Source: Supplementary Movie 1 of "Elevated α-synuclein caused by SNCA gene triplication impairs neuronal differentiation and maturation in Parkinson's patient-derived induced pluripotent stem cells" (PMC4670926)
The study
The authors use human neural progenitor lines made from induced pluripotent stem cells of a Parkinson's disease patient with a triplication of the SNCA gene (encoding alpha-synuclein) and of healthy people. They differentiate the lines in parallel by a two-stage protocol for dopaminergic neurons and compare them.

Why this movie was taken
It follows live cultures through the second stage, in DA2 medium (cAMP, BDNF, GDNF), after about 10 days in the first medium and re-plating at about 310 cells per mm2 on poly-L-lysine plus laminin. Left, labelled 1754: patient line (SNCA triplication). Right, labelled 1761: control line from the patient's unaffected sister. Each side shows a 3 x 3 mosaic of adjoining fields, with the bottom-left tile enlarged below it. Images are transmitted light (the legend says phase contrast), with no fluorescent marker. The same dish region was imaged on each day shown; the printed label runs from Day 01 to Day 16. The original compilation plays at 1 image per second; many file frames are repeats. No scale bar is visible.

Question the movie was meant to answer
How do the number, shape and arrangement of cells in each line change over days in DA2 medium, and do the two lines differ?

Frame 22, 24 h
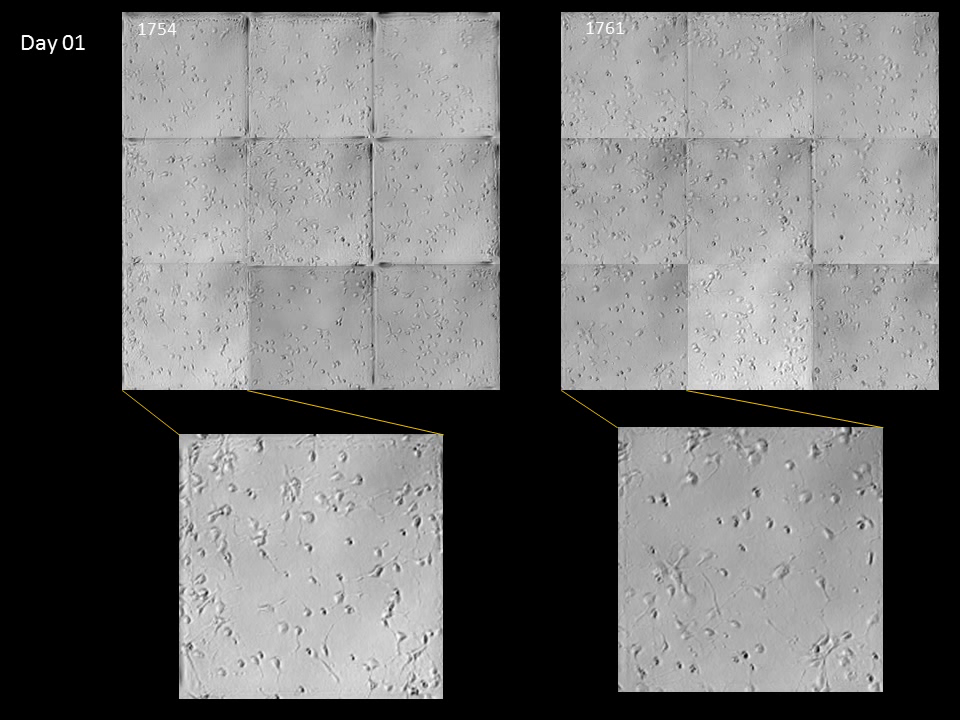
These cultures hold human neural progenitors partway to becoming dopaminergic neurons, freshly re-plated as dispersed cells. Laminin gives their integrins a surface to grip and extend processes on, while DA2 medium pushes them to mature: cAMP promotes cell-cycle exit and neurite growth, BDNF acts through TrkB, and GDNF through RET. In other such cultures, progenitors leave the cycle, grow neurites and join into networks, while any that stay cycling keep adding cells. The patient line, 1754, carries four SNCA copies instead of two, so it can make about twice the normal alpha-synuclein, a vesicle- and membrane-binding protein. The movie asks whether that genotype alters survival, proliferation or neurite growth compared with the sister's line, 1761.

At Day 01 both lines are recovering from dissociation. Most cells sit singly with bare substrate between them, and many are still compact and rounded, either not yet spread or failing; shape alone cannot separate these. Others have attached and begun to polarise, sending out one or two thin processes, and a few small groups radiate processes together, probably from undissociated clumps or early re-aggregation. The lines start at broadly similar density and stage, with no clear genotype difference yet. Without markers, neuronal identity remains unproven.

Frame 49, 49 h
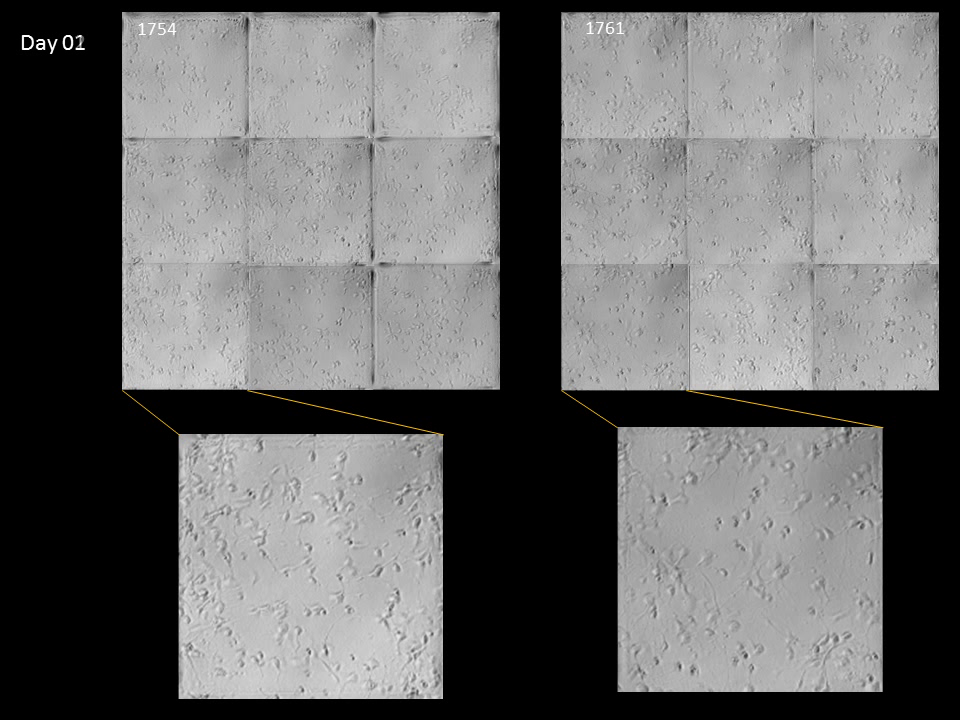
The cells probably spent this interval attaching, moving and reshaping on laminin, but the frame cannot yet show how far that went. It is a blend of two days, with the Day 01 and Day 02 labels overprinted, so the seemingly denser, softer-edged cells are two populations superimposed and not evidence of division. Until the blend begins, the repeated Day 01 image shows no biological change.

Some faint cell bodies and processes now appear on substrate that was bare on Day 01, in both the patient and control lines, while the Day 01 cells fade in place. This suggests that many cells do not sit where they did a day earlier. Migration by actin-driven traction on laminin is a likely cause, though loss of loosely attached cells, or a small offset in re-imaging the dish, would also displace them. Survival, neurite length and any SNCA effect cannot be judged from this frame.

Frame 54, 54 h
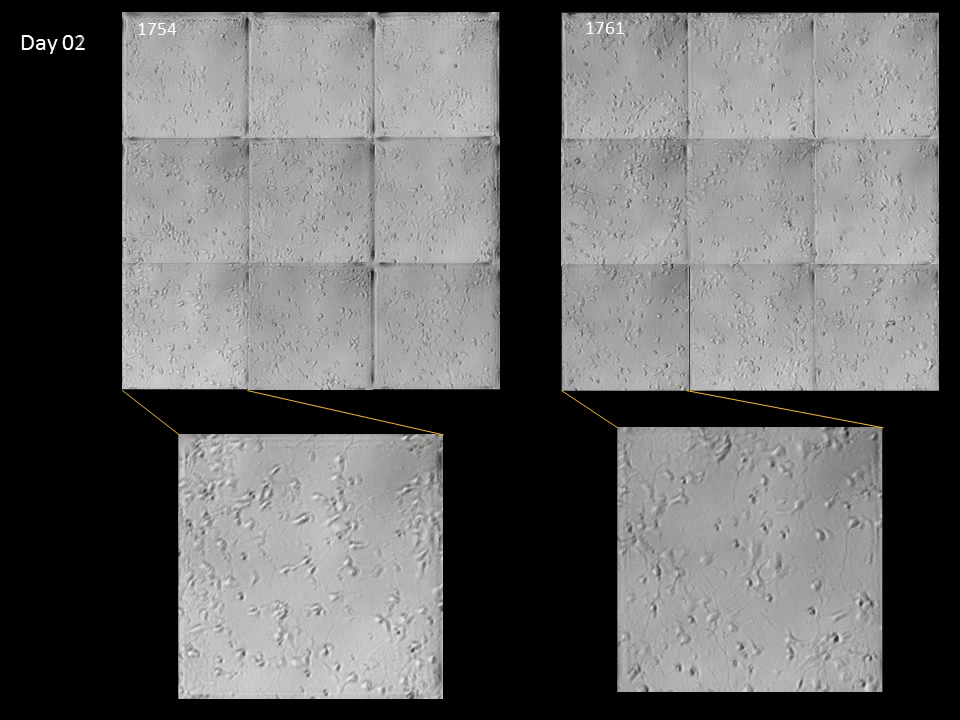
Over their second day in DA2 medium, cells of both lines have stayed attached and are moving from recovery into process outgrowth, now that the Day 02 image has largely replaced Day 01. In the control line's enlarged field, long, very fine processes cross bare substrate and reach toward neighbouring cells and small groups. Growth cones probably drive this, gripping laminin through integrins while actin and microtubules push the shaft forward, helped by cAMP and the neurotrophic factors.

The patient cells have also become elongated or bipolar, and many sit in short chains or clumps, but their visible processes look mostly shorter. That could be an early lag in outgrowth, but a single field, local density or focus on thin processes could explain it, so it cannot yet be assigned to SNCA dosage. The altered cell arrangement fits migration and regrouping. Cell density has not clearly changed in either line, and compact rounded cells persist in both.

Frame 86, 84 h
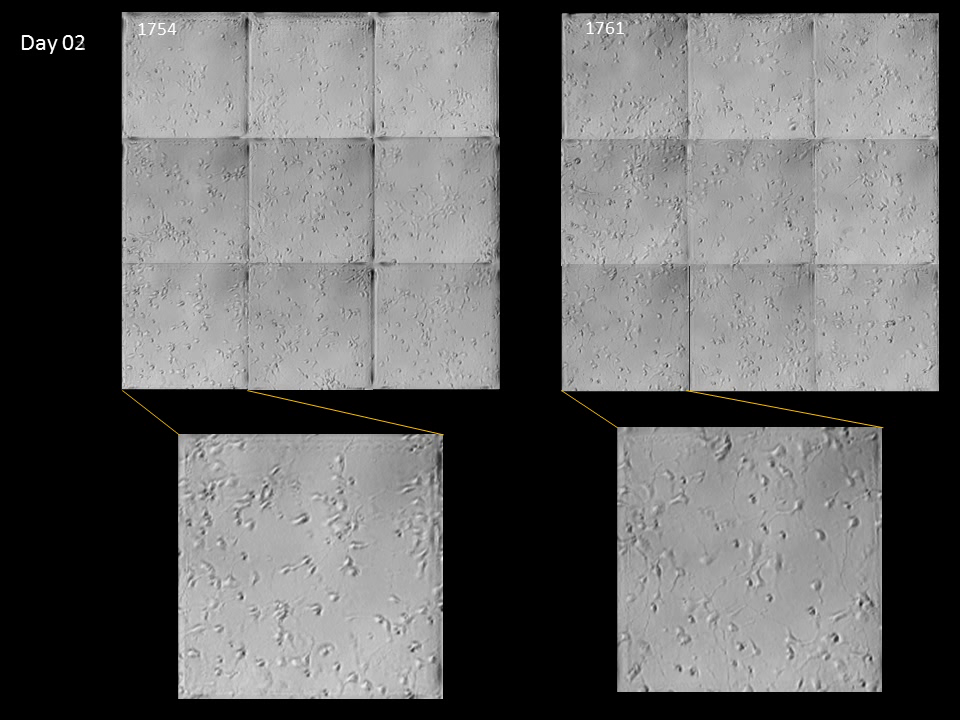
Neither line visibly changed over this interval: the same Day 02 image is held, so the fixed cells and processes say nothing about whether they had stopped moving, dividing or growing. The slight softening at the end is probably the start of the next blend and not a cell response.

With the Day 01 remnant gone, Day 02 is easier to read. Some of the fainter cells at 54 h were leftovers from Day 01, so that frame overstated crowding. Patient cells lie in short chains and pairs, some apparently joined by a short process, and a few also send fine, longer processes across bare substrate. Patient cells can therefore start outgrowth, which weakens the idea of a general lag, although long processes still look commoner among the control cells. Adhesion between neighbours or incomplete dissociation could explain the pairs, as could recent division; one time point cannot separate these.

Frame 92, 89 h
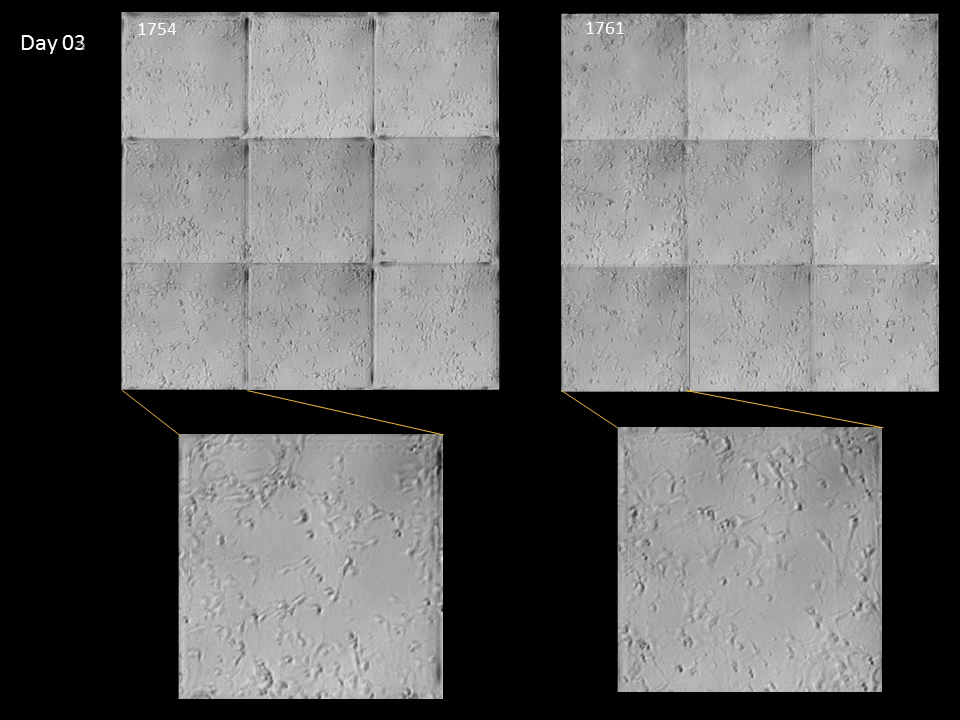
Between their second and third days in DA2 medium, cells of both lines exchange neighbours and some link into strands, as the Day 03 image largely replaces Day 02. In the patient line's enlarged field, scattered cells have given way to a more continuous, branching band of bodies and short processes, with bare substrate beside it. The control cells there include more spindle-shaped bodies with long, tapering processes.

Migration along laminin and along neighbours' processes probably drives this, with adhesion molecules such as N-cadherin or NCAM holding contacts once made. Linking is only local, because many cells of both lines still stand alone as compact bodies, so the cultures as a whole are not giving up isolated positions. Division could also enlarge groups, but a Day 02 remnant still inflates apparent crowding, so growth is unproven.

The patient cells look more clustered in this one field, but this does not establish an SNCA effect.

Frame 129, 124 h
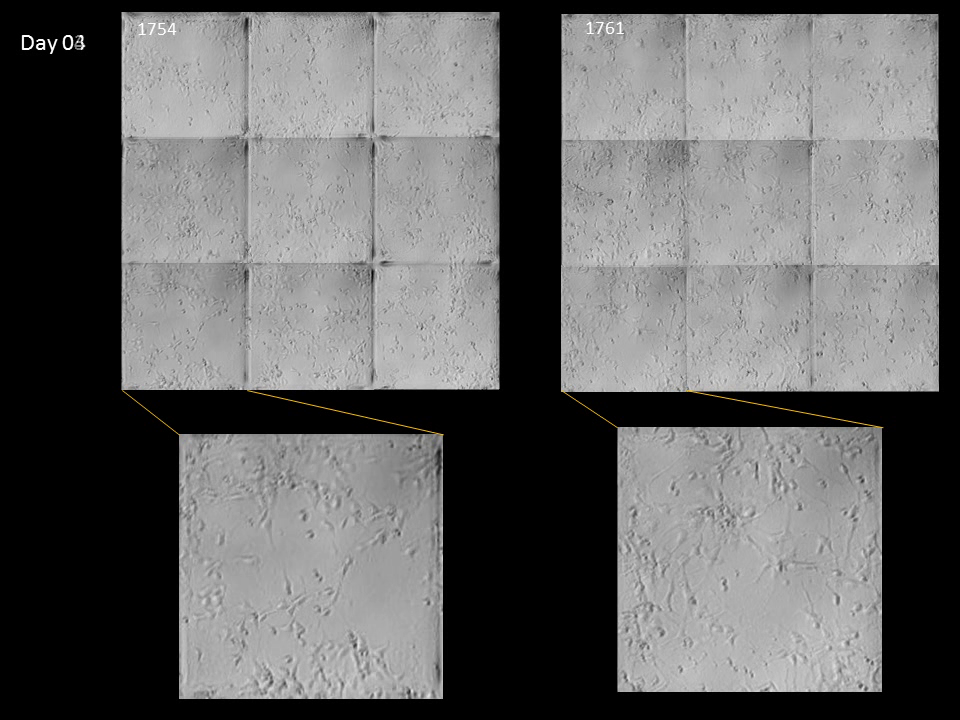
Between their third and fourth days, cells of the control line seem to be building connections around small groups: as Day 04 begins to blend in, long fine processes radiate from a cluster that was mainly a short row of bodies on Day 03. Growth-cone advance on laminin probably extends them, while adhesion and migration may gather the bodies into a hub. In the patient line, faint new elongated bodies and processes appear beside the Day 03 strands, again suggesting movement or outgrowth. The strands' apparent persistence proves nothing about stable contacts, because Day 03 still shows through, and the blend also rules out judging cell number.

Before that, the held Day 03 image gives no information on hour-by-hour behaviour. It confirms the patient cells' chains around bare substrate, and many single, compact cells in both lines. A genotype difference remains unproven.

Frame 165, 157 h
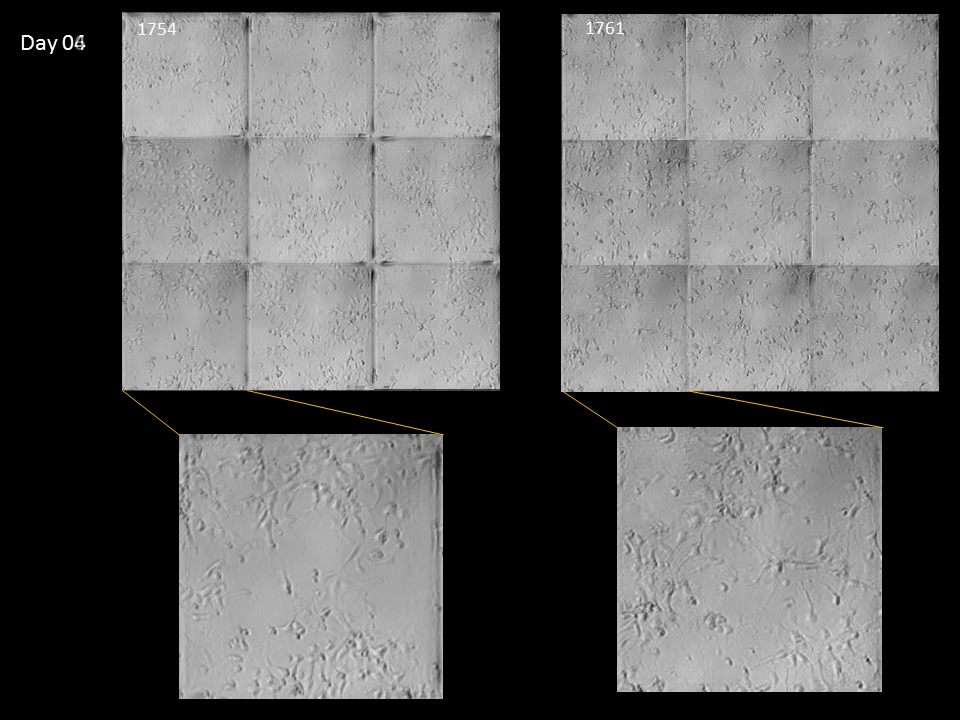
By Day 04 the patient cells have rearranged rather than consolidated. Once the Day 03 remnant clears, the strand that crossed the middle of the enlarged field is gone, leaving a few isolated cells on bare substrate, while a chain of touching cells still arcs across the upper part, near where the Day 03 band lay. Some chains were therefore provisional contacts, probably undone as cells crawled away on laminin, though detachment or death could also have emptied the space; the upper arc may have lasted or re-formed. Elsewhere in the mosaic patient cells also lie in bands around bare gaps, with fewer bodies standing alone than in the control line.

The control cells keep a compact cluster and a nearby star-like group joined by fine processes, which supports the hub suggested at 124 h. Growth cones stabilised by adhesion could maintain such links, but synapses cannot be inferred. Many compact, single cells remain in both lines.

The held Day 04 image gives no information on hourly behaviour. At the end Day 06 blends in, with new bodies and processes in both lines; the overlap exaggerates crowding, so proliferation and an SNCA effect remain unproven.

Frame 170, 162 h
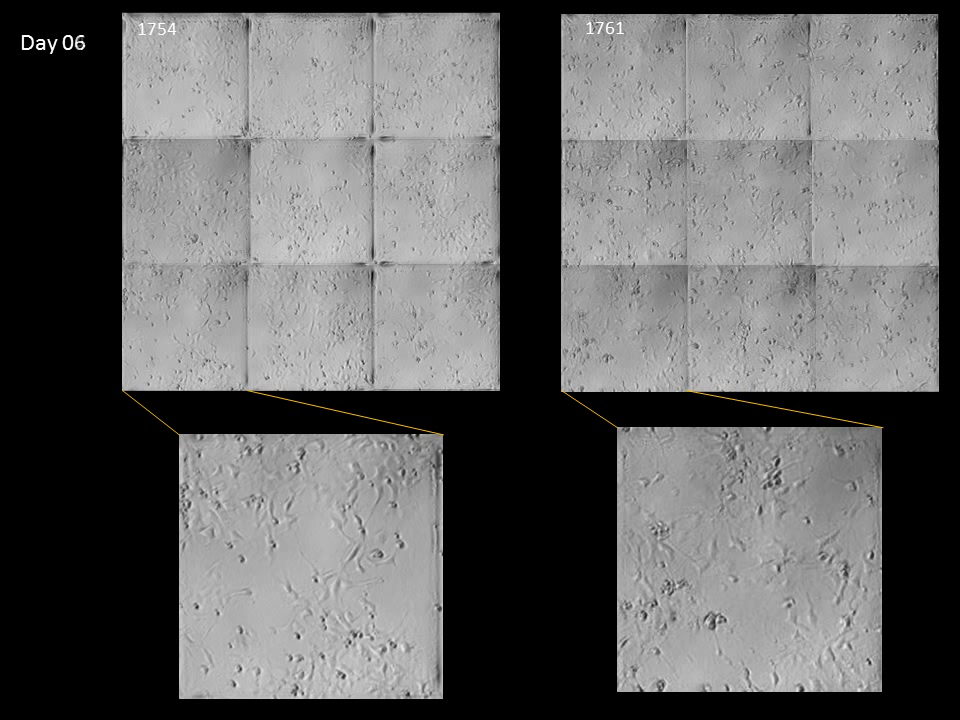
Between their fourth and sixth days, control cells seem to be gathering into compact clumps. The Day 06 image, now dominant, shows several tight knots of rounded bodies in the enlarged field; one sits where a small cluster already lay on Day 04, so some contacts probably lasted. Cell-cell adhesion outcompeting grip on laminin could draw bodies together, but local division or clumping of dying cells could look the same. The star-like group is reduced: its long paired processes are fading with the Day 04 image, but a smaller cell group with radiating processes holds the same place as Day 06 strengthens. The hub therefore appears to have been pared back and not dissolved, with some processes withdrawn or moved.

Patient cells look more dispersed: elongated cells with processes now occupy parts of the formerly bare centre, among many small, compact, dark bodies. Migration probably refilled this space. The compact bodies could be rounded neuronal somata, mitotic cells or dying cells; without markers, these cannot be separated. The lines now differ locally in arrangement, reversing the earlier impression of more clustered patient cells, which argues against a fixed SNCA effect on clustering.

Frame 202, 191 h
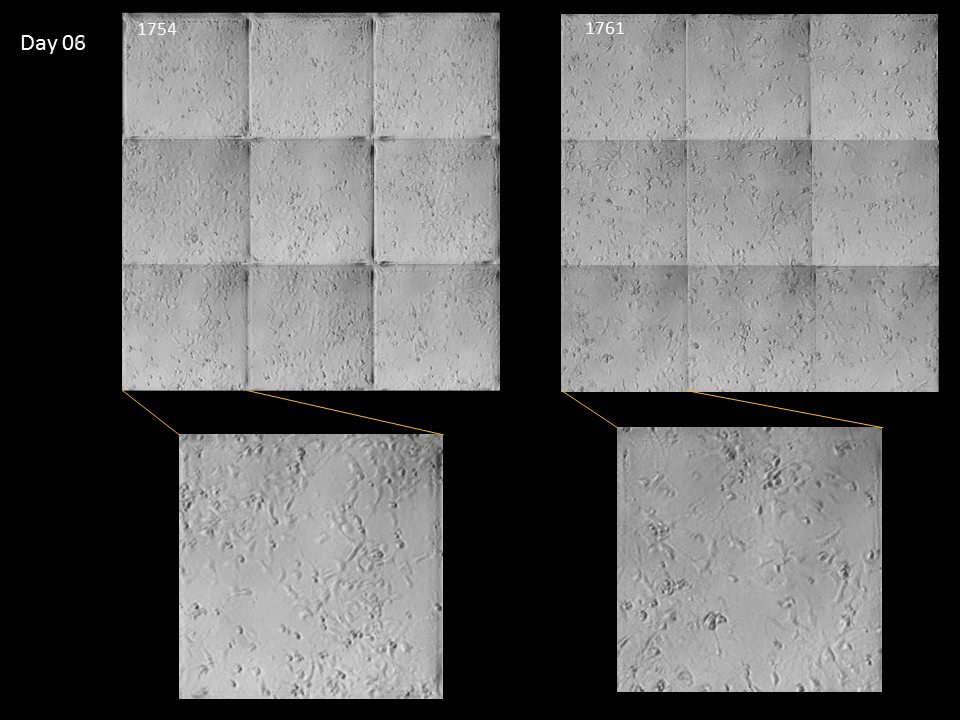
Control cells are holding both kinds of contact at once on Day 06: tight knots of bodies, and fine processes running across bare substrate from a knot to neighbouring spread cells. These links, and the reduced star-like group near the centre, stay sharp once the Day 04 remnant clears, so they belong to Day 06, and the star-like group's site has stayed occupied for about two days. Adhesion probably compacts the bodies while laminin-anchored processes keep them connected, although synapses cannot be inferred. Patient cells form a loose strand of elongated bodies and scattered compact ones, with bare substrate still between them.

The held Day 06 image says nothing about hourly behaviour. At the end, a later image starts to blend in, with extra elongated bodies along the patient strand and around its upper group, and new bodies beside the control knots. Migration or spreading into these places is likely, and division is possible, but the overlap inflates crowding. Neither growth nor an SNCA effect can be judged yet.

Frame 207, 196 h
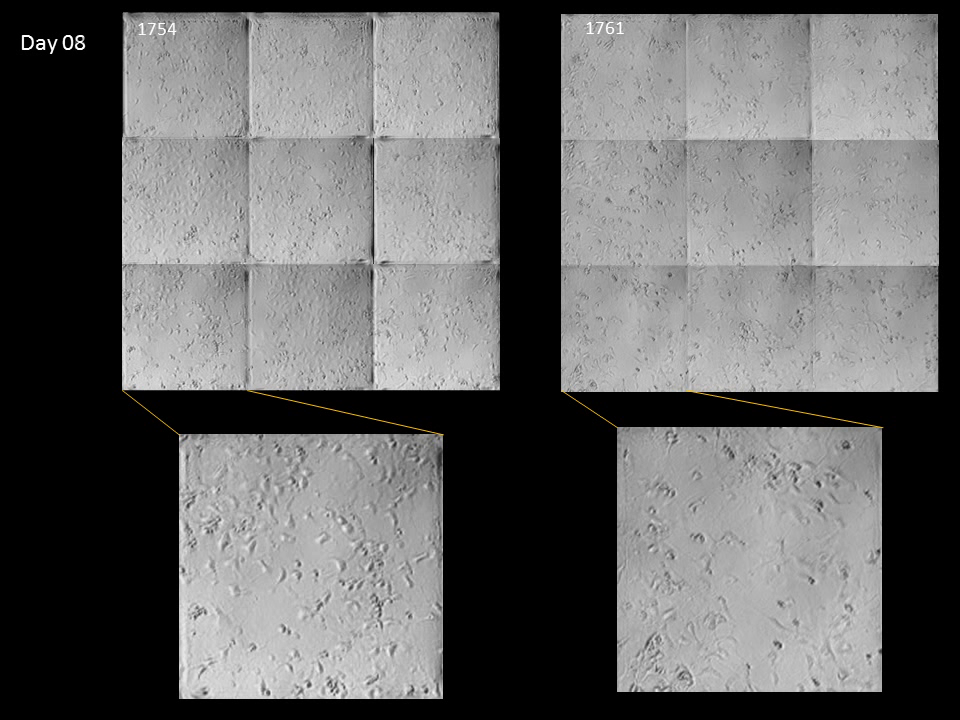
Between Day 06 and Day 08, the patient line begins to pull ahead in cell number while cells of both lines regroup. As Day 08 comes to dominate, patient bodies occupy ground that was open on Day 06 in tile after tile, whereas control cells under the same overprint still leave wide bare areas. Net division, probably by progenitors that are still cycling, is the likely cause; cells moving in from outside, or flat, low-contrast cells rounding up into view, could add to it. The Day 06 remnant exaggerates the crowding, so its size cannot be read yet.

In the control line's enlarged field, the isolated tight knot low in the centre is gone and the upper one has given way to a looser group of separate bodies with streak-like, spread cells beside it, while a larger cluster occupies the lower corner. Knot cells probably crawled apart on laminin where traction beat cell-cell adhesion, though detachment or death could also remove a knot.

Patient cells now lie mostly as short, curved or compact bodies, with a few small knots and a dense patch where the loose strand ran, so clumping is not particular to the control line. Process retraction, or neuronal bodies rounding up above thin, poorly visible neurites, could explain the shorter shapes; stress is also possible.

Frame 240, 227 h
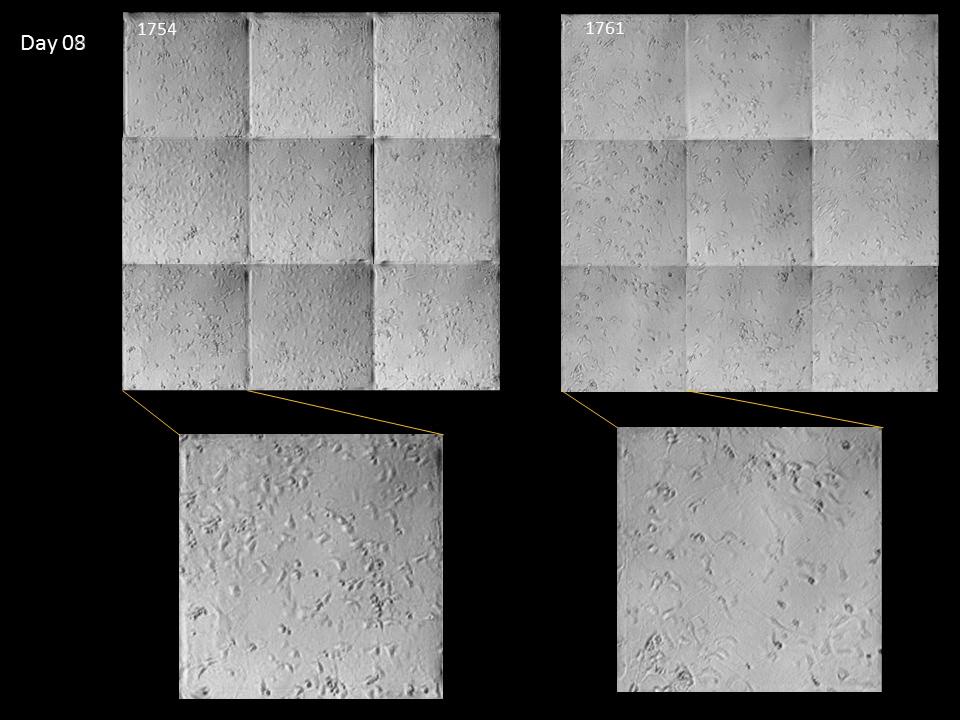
Patient cells are clearly the more numerous by Day 08. With the Day 06 remnant gone, their mosaic holds about one and a half times as many bodies as the control mosaic, every patient tile exceeds every control tile, and most of the large bare gaps have closed, while the control line keeps its earlier density. Both lines held similar numbers through Day 04, so uneven plating is a poor explanation; division in the patient line fits better, though movement into the imaged region cannot be excluded.

Most patient cells are short, curved or compact, but they have not given up process contact: thin processes extend from the dense patch toward neighbouring bodies, which weakens the broad process retraction I considered at 196 h. Adhesion probably holds the small knots while the surrounding cells keep their grip on laminin. Control cells keep the loose upper group and the larger cluster in the lower corner, so both belong to Day 08 and are not overlap. The held image says nothing about hourly behaviour.

At the end, a later day begins to blend in. Faint long, fine processes appear across the control line's bare substrate, and faint elongated forms in the patient line's open lower area. Continued neurite outgrowth and migration are the likely causes. An SNCA effect cannot be assigned from one line per genotype.

